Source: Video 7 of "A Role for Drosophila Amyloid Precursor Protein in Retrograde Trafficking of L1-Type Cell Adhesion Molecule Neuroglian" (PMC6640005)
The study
The authors use the giant fiber (GF) neurons, two large central neurons of the adult Drosophila escape circuit, to ask what APPL, the fly homolog of Amyloid Precursor Protein, does in axonal transport. They film fluorescently tagged vesicles in GF axons of isolated adult nervous systems.

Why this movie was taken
It shows the APPL null mutant (APPLd, as labelled); a wildtype recording is its counterpart. LAMP1-GFP, a marker of endo-lysosomal vesicles, is expressed in the GFs with R68A06-Gal4. Flies were 1–5 days old. Live confocal view of GF axons in the cervical connective, single GFP channel shown in grey, not photobleached. Labels place the soma to the left and the synapse to the right, so leftward is retrograde and rightward anterograde. The two horizontal bands are probably the two GF axons, but this is not stated. The related kymographs were from videos at 2 frames per second; the file has 56 frames, and whether all recorded frames are included is not stated. No scale bar.

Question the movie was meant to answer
How do LAMP1-GFP vesicles behave in axons lacking APPL: which are stationary, which move, and in which direction?

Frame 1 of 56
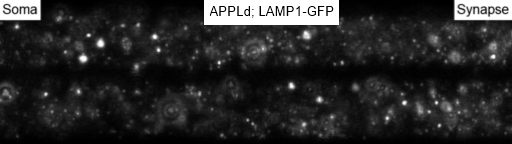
The giant fiber axons carry the fly's escape command from brain to thorax, and each must maintain a long process far from its soma. LAMP1-GFP sits in the membranes of late endosomes, lysosomes and related carriers, so each punctum reports an endo-lysosomal compartment. In axons generally, microtubules point their plus ends toward the synapse: kinesins haul these organelles outward, while dynein returns maturing ones, loaded with material for degradation, toward the soma. Many pause or stay docked, often because opposing motors or tethers hold them. APPL is a transmembrane protein that is itself transported, and it has been proposed to influence motor recruitment or cargo traffic; this null mutant tests whether endo-lysosomes still move without it.

At the start, both bands, probably the two axons, are well stocked with LAMP1 compartments along the whole visible length, so APPL is not needed for these organelles to form or enter the axon. The population is mixed: many small faint puncta, probably small carriers, among fewer bright bodies that may be larger lysosomes or unresolved clusters. The concentric rings are probably out-of-focus bright vesicles rather than giant organelles. No obvious pile-up stands out, but a single frame cannot separate stationary from moving vesicles or reveal direction.

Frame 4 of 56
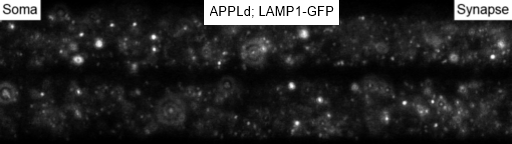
Endo-lysosomes are already moving without APPL, mostly slowly toward the soma, as expected for dynein-driven return of maturing organelles. In the upper axon near the soma end, one bright body and several smaller LAMP1 puncta step retrogradely in each frame, by differing amounts. In the lower axon, some puncta also creep somaward. Other bright compartments in both axons stay in place, so drift of the whole tissue cannot explain the movement. The stationary ones are probably docked, or held by opposing motors.

At least one larger body near the synapse end of the upper axon appears to go the other way: it stays beside a stationary punctum, then shifts toward the synapse in the last step. This suggests kinesin-driven transport is also still available.

The moving bright body now appears as a ring. This could be LAMP1 membrane around an unlabelled lumen, but a slight focus change would look the same. Three steps are too few to judge how transport compares with wildtype.

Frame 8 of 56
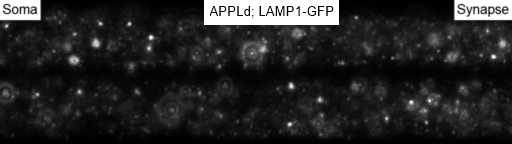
Without APPL, endo-lysosomes still travel both ways. In the lower axon near the synapse end, one bright LAMP1 punctum advances steadily toward the synapse while a ring-like neighbour creeps somaward. A whole-axon shift cannot produce such opposed movement, so kinesin and dynein are probably both engaged on neighbouring organelles. Elsewhere in this axon, one bright punctum steps somaward beside compartments that hold still.

In the upper axon near the soma, retrograde movement continues at unequal rates. One small punctum covers about three times the distance of the large bodies, then slows at the last step. Load, motor number or tethering could each explain the difference. Most compartments nearby shift somaward, but a few faint ones among them hold still, so local axon movement is an unlikely cause even of the slow creep.

The body that hopped outward near the synapse end of the upper axon edges little further, yet keeps the ground it gained on its fixed neighbour. It therefore made a real but brief outward step and then stopped, rather than a run. The ringed body keeps its dark centre, which favours a membrane-bounded lumen but does not exclude defocus.

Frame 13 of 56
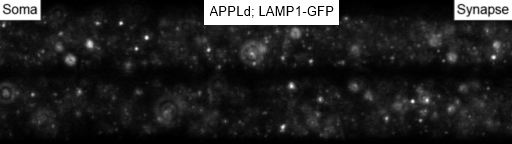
Retrograde traffic remains the commonest behaviour without APPL, but an endo-lysosome now makes a clear outward run. Midway along the upper axon, at its inner edge, a LAMP1 punctum appears beside a bright neighbour and advances toward the synapse in every step, several times faster than the earlier anterograde punctum of the lower axon, while the neighbour edges somaward. Opposed movement from almost the same place implies separate motors on each organelle, probably kinesin on one and dynein on the other.

In the upper axon near the soma, two compact puncta that began almost side by side separate: one travels somaward two to three times as far as the other. A third, farther toward the synapse, also runs somaward past more static bodies. Dynein is probably pulling individual organelles against differing loads or tethers.

The lower axon mixes states too: some bright puncta barely move, while others step somaward. The anterograde punctum near its synapse end almost stalls, edging forward only late, as its somaward-moving neighbour closes the gap. A pause, perhaps from motor competition or a tether, would explain this.

Both ring-like bodies I tracked have lost their clear dark centres, so focus change now seems likelier than a resolved lumen.

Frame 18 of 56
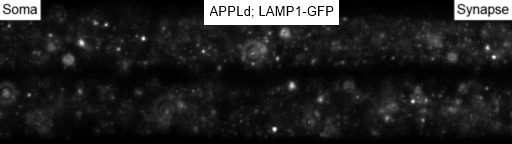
Individual endo-lysosomes keep making sustained runs toward the soma without APPL, which implies that dynein can still engage them. In the upper axon, a large LAMP1 body midway along runs steadily somaward, well past the smaller compartments beside it, so size alone does not set speed. At the synapse end, one punctum heads somaward while the bright one next to it stays put. Near the soma, the two large bodies that seemed to creep together now separate, one slowing while the other continues, as expected if each is moved on its own.

In the lower axon, a bright punctum near the outer edge also moves somaward in small steps, while the brightest one midway along remains fixed, probably docked.

Outward traffic is brief. The lower axon's anterograde punctum has all but stopped. The outward runner midway along the upper axon takes one more large step toward the synapse, halts, then drifts slowly back toward the soma. It can be followed as one punctum through the turn, so a single organelle reverses direction, probably by a switch in which motor is winning.

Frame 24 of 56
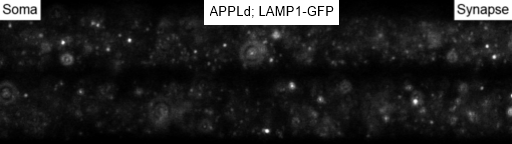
Dynein-driven return still dominates without APPL, but outward transport is also at work in the lower axon near the synapse end. A fairly large LAMP1 compartment there, almost still before, advances toward the synapse through most of the interval. From the last few frames, a compact bright punctum nearer the outer edge, which had come somaward and then paused, sets off outward too. Both move past compartments that hold still, so kinesin is probably carrying each one; the second has reversed direction after a pause.

In the upper axon near the soma, a bright compartment travels somaward at an almost even pace, overtakes the large round body beside it, which barely moves, and leaves a dimmer companion behind. A smaller punctum starts nearly as fast, then slows by more than half, probably through a tether or motor competition.

The lower axon's outer-edge punctum nearer the soma sits almost still, then resumes a somaward run, so a pause need not mean permanent docking; the bright one midway along stays fixed. The stalled anterograde punctum nudges forward, then back, and brightens as a neighbour reaches it. That could be fusion or simple overlap. New compartments enter at the synapse edge, consistent with retrograde arrival.

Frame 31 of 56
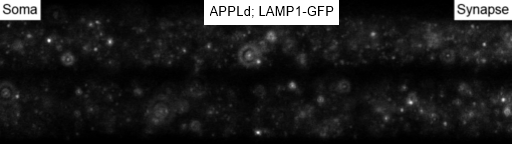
Without APPL, endo-lysosomes can start, stop and resume runs in either direction independently, most clearly near the synapse end. In the lower axon there, the compact punctum that had just turned outward runs quickly toward the synapse, then halts and holds. The larger outward compartment beside it also comes to rest. Meanwhile a small punctum that was barely moving sets off somaward, and the compartment that recently entered at the synapse edge speeds up past a larger body whose own creep fades to a stop. In the upper axon at that end, one LAMP1 punctum stops early while its brighter neighbour runs somaward, draws level, then slows and dims, probably leaving focus. Such switching probably reflects motor engagement, competition or tethering on each organelle.

Near the upper-axon soma end, one bright compartment keeps up a long, steady somaward run while the one ahead of it slows by about half; the large round body holds still. The big midway compartment pauses for several frames before moving on. The lower axon's outer-edge punctum runs, then pauses again.

The formerly anterograde punctum now edges somaward and, for a time, appears as two neighbouring puncta, favouring overlap over the fusion I suggested.

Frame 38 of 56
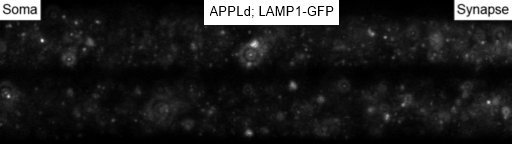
Without APPL, endo-lysosomes keep returning toward the soma, and docked organelles do not appear to block them. Midway along the upper axon, a large LAMP1 compartment runs somaward at a nearly even pace until it lies beside the big ringed body, while a smaller punctum moves along that body's other side. The ringed body itself stays put, so the moving organelles probably use other microtubules or go around it; they could also lie at different depths. At the soma edge of the lower axon, another punctum closes on a stationary ringed body.

Speed still changes from organelle to organelle. The lower axon's outer-edge punctum resumes a steady run, and the compartment that entered at the synapse edge moves fast, then nearly stalls. Near the upper-axon soma end, the leading punctum also slows while the one behind keeps running, consistent with local tethering or motor competition.

The formerly anterograde punctum dims and separates into weaker spots, further favouring overlap. I see no sustained outward run.

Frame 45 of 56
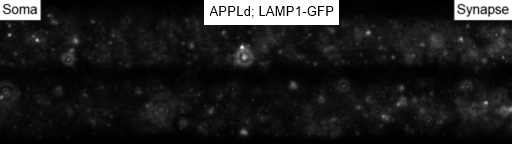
Organelles that seemed docked can still be set moving without APPL. Midway along the upper axon, the large ringed LAMP1 compartment, which I described as staying put, now advances somaward throughout the interval. The bright compartment beside it covers about twice the distance, accelerates late and passes its centre. Dynein is probably engaged on each separately, though brief contact or local axon movement could contribute to the ringed body's slower shift. Its rings tighten as its centre brightens, which favours a vesicle coming toward focus over a growing or filling lumen.

Elsewhere, a faint ringed compartment in the lower axon keeps up one of the fastest somaward runs, while the bright body midway along that axon stays fixed, so tissue drift is not the cause. In the upper axon near the soma, the trailing punctum runs as the leader creeps and the large round body stays still. Another punctum runs somaward near the synapse end. I still see no sustained outward run.

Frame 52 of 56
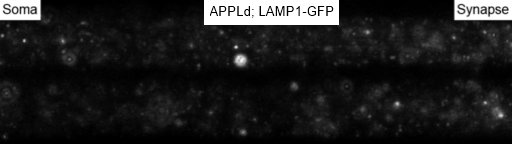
Without APPL, the smallest endo-lysosomal carriers make the fastest runs toward the soma. One small LAMP1 punctum at the synapse end of the lower axon and another along the inner edge of the upper axon cover two to three times as much ground per frame as the bright puncta near the soma. Light load or weak tethering could explain this, though earlier a large body outran smaller ones.

Outward transport also restarts. In the outer half of the lower axon near the synapse end, the compact punctum that ran outward earlier and then held still for many frames sets off toward the synapse again, past static neighbours. A long pause therefore did not end its kinesin-type movement; it probably kept or regained outward motors while held.

At the synapse edge, a bright punctum and a diffuse body travel somaward together while a neighbour stays fixed. They could be one organelle, a tethered pair or separate cargoes overlapping.

In the upper axon, one punctum runs steadily past the stationary round body near the soma. The midway ringed body keeps creeping, and its rings collapse into a compact bright body, strengthening the case for focus change. One lower-axon ring edges slightly toward the synapse.

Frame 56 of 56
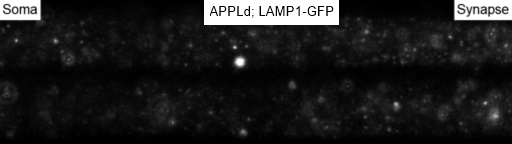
Endo-lysosomes lacking APPL end the movie moving mostly toward the soma while others stay docked, but one still runs outward. In the outer half of the lower axon near the synapse end, the compact LAMP1 punctum that had just restarted keeps advancing toward the synapse in every step, faster than the somaward puncta near the soma. It has now made two outward runs separated by a long halt.

At the synapse edge of the lower axon, the bright punctum shifts somaward in every step, covering about twice the distance of the diffuse body beside it and ending largely over it. That argues against the single organelle or rigidly tethered pair I suggested; separate cargoes passing at different depths fit better, though contact remains possible. The compact neighbour only jitters in place.

In the upper axon near the soma, the leading punctum keeps running somaward while its follower holds, jumps and slows again, past the stationary ringed body. The midway body almost stops creeping and sharpens into a compact spot, again favouring focus change.

Overall, APPL loss leaves dynein-type return working, and kinesin-type transport too: outward runs were few and mostly short, but recurred through the movie. Whether their scarcity, or the frequent pausing, reflects the mutation requires comparison with wildtype.

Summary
LAMP1 marks late endosomes, lysosomes and related carriers. In axons generally, dynein returns these organelles to the soma and kinesins carry them outward. In these APPL-null axons, endo-lysosomes filled both axons from frame 1, and somaward steps were visible by frame 4. In the upper axon, a large body near the soma crept retrogradely until about frame 13–24, then stayed put while others passed it. A midway compartment ran somaward, paused around frames 25–30, moved fastest between frames 31 and 45, and passed a ringed body that itself began creeping after frame 38. A lower-axon outer-edge punctum ran with pauses and had stopped by about frame 45. One bright lower-axon body held still throughout. Outward movement was rarer but recurred. One lower-axon punctum advanced in frames 1–13, stalled, and drifted somaward after a neighbour reached it around frame 24. An upper-axon punctum ran outward in frames 8–14, then turned back. A larger lower-axon compartment advanced around frames 18–24. A compact lower-axon punctum came somaward until about frame 13, ran outward in frames 22–27, held, and ran outward again from frame 49 to the end. If all frames are included at 2 per second, this spans about 28 seconds. Dimming takes roughly two-thirds of the signal of stationary bodies, making late faint vesicles easier to miss.

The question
Without APPL, endo-lysosomes are mixed. Among compartments that could be followed across an interval up to frame 45, about 35–46% moved somaward, about 41–57% barely moved, and 5% or fewer moved outward; such tracking favours slow, bright vesicles. Frames 13, 24 and 45 show the retrograde traffic best. Large bodies include both stationary and moving ones, and some switch. Outward runs are few, a handful of clear ones (frames 8–14, 18–24, 22–27 and 49–56), mostly short and often followed by a halt or reversal. The movie answers direction and mobility clearly for bright vesicles, but only partly for faint ones. In the wildtype counterpart, counted the same way, somaward movement also dominates: 139 long somaward tracks against 12 outward, compared with 73 and 1 here. That count missed the clear outward runs listed above, and there is one recording per genotype, so a loss of outward transport is suggested at most, not shown. The APPLd allele also carries chromosomal rearrangements and background mutations (PMC13682386), so any difference need not come from APPL alone.

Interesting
First, single organelles reverse. One punctum went out and back, and another came somaward, paused, then ran outward twice. This suggests that both motor types can act on the same organelle without APPL. In other cells ARL8 links endo-lysosomes to kinesins and, through RUFY3 and RUFY4, to dynein (PMC8938451), so such a switch is one candidate. Moderate confidence in the reversals, low in the cause; imaging tagged kinesin or dynein with LAMP1 would test it.

Second, neighbours dock and run independently, in opposite directions or beside fixed bodies. This suggests control on each organelle, by tethers or motor competition, rather than by the axon as a whole. Two encounters preceded somaward movement (around frame 24 and frames 38–45), but chance overlap is quite possible. Moderate confidence in the independence, low in the cause; imaging microtubules with LAMP1, with and without acute dynein inhibition, would help.

Third, fast and slow runners coexist, and size does not reliably predict speed. LAMP1 may be marking carriers of differing maturity, with different motors. Low to moderate confidence, because focus distorts apparent size. An acidity or cathepsin-activity reporter tracked with LAMP1 could relate maturation to motion.

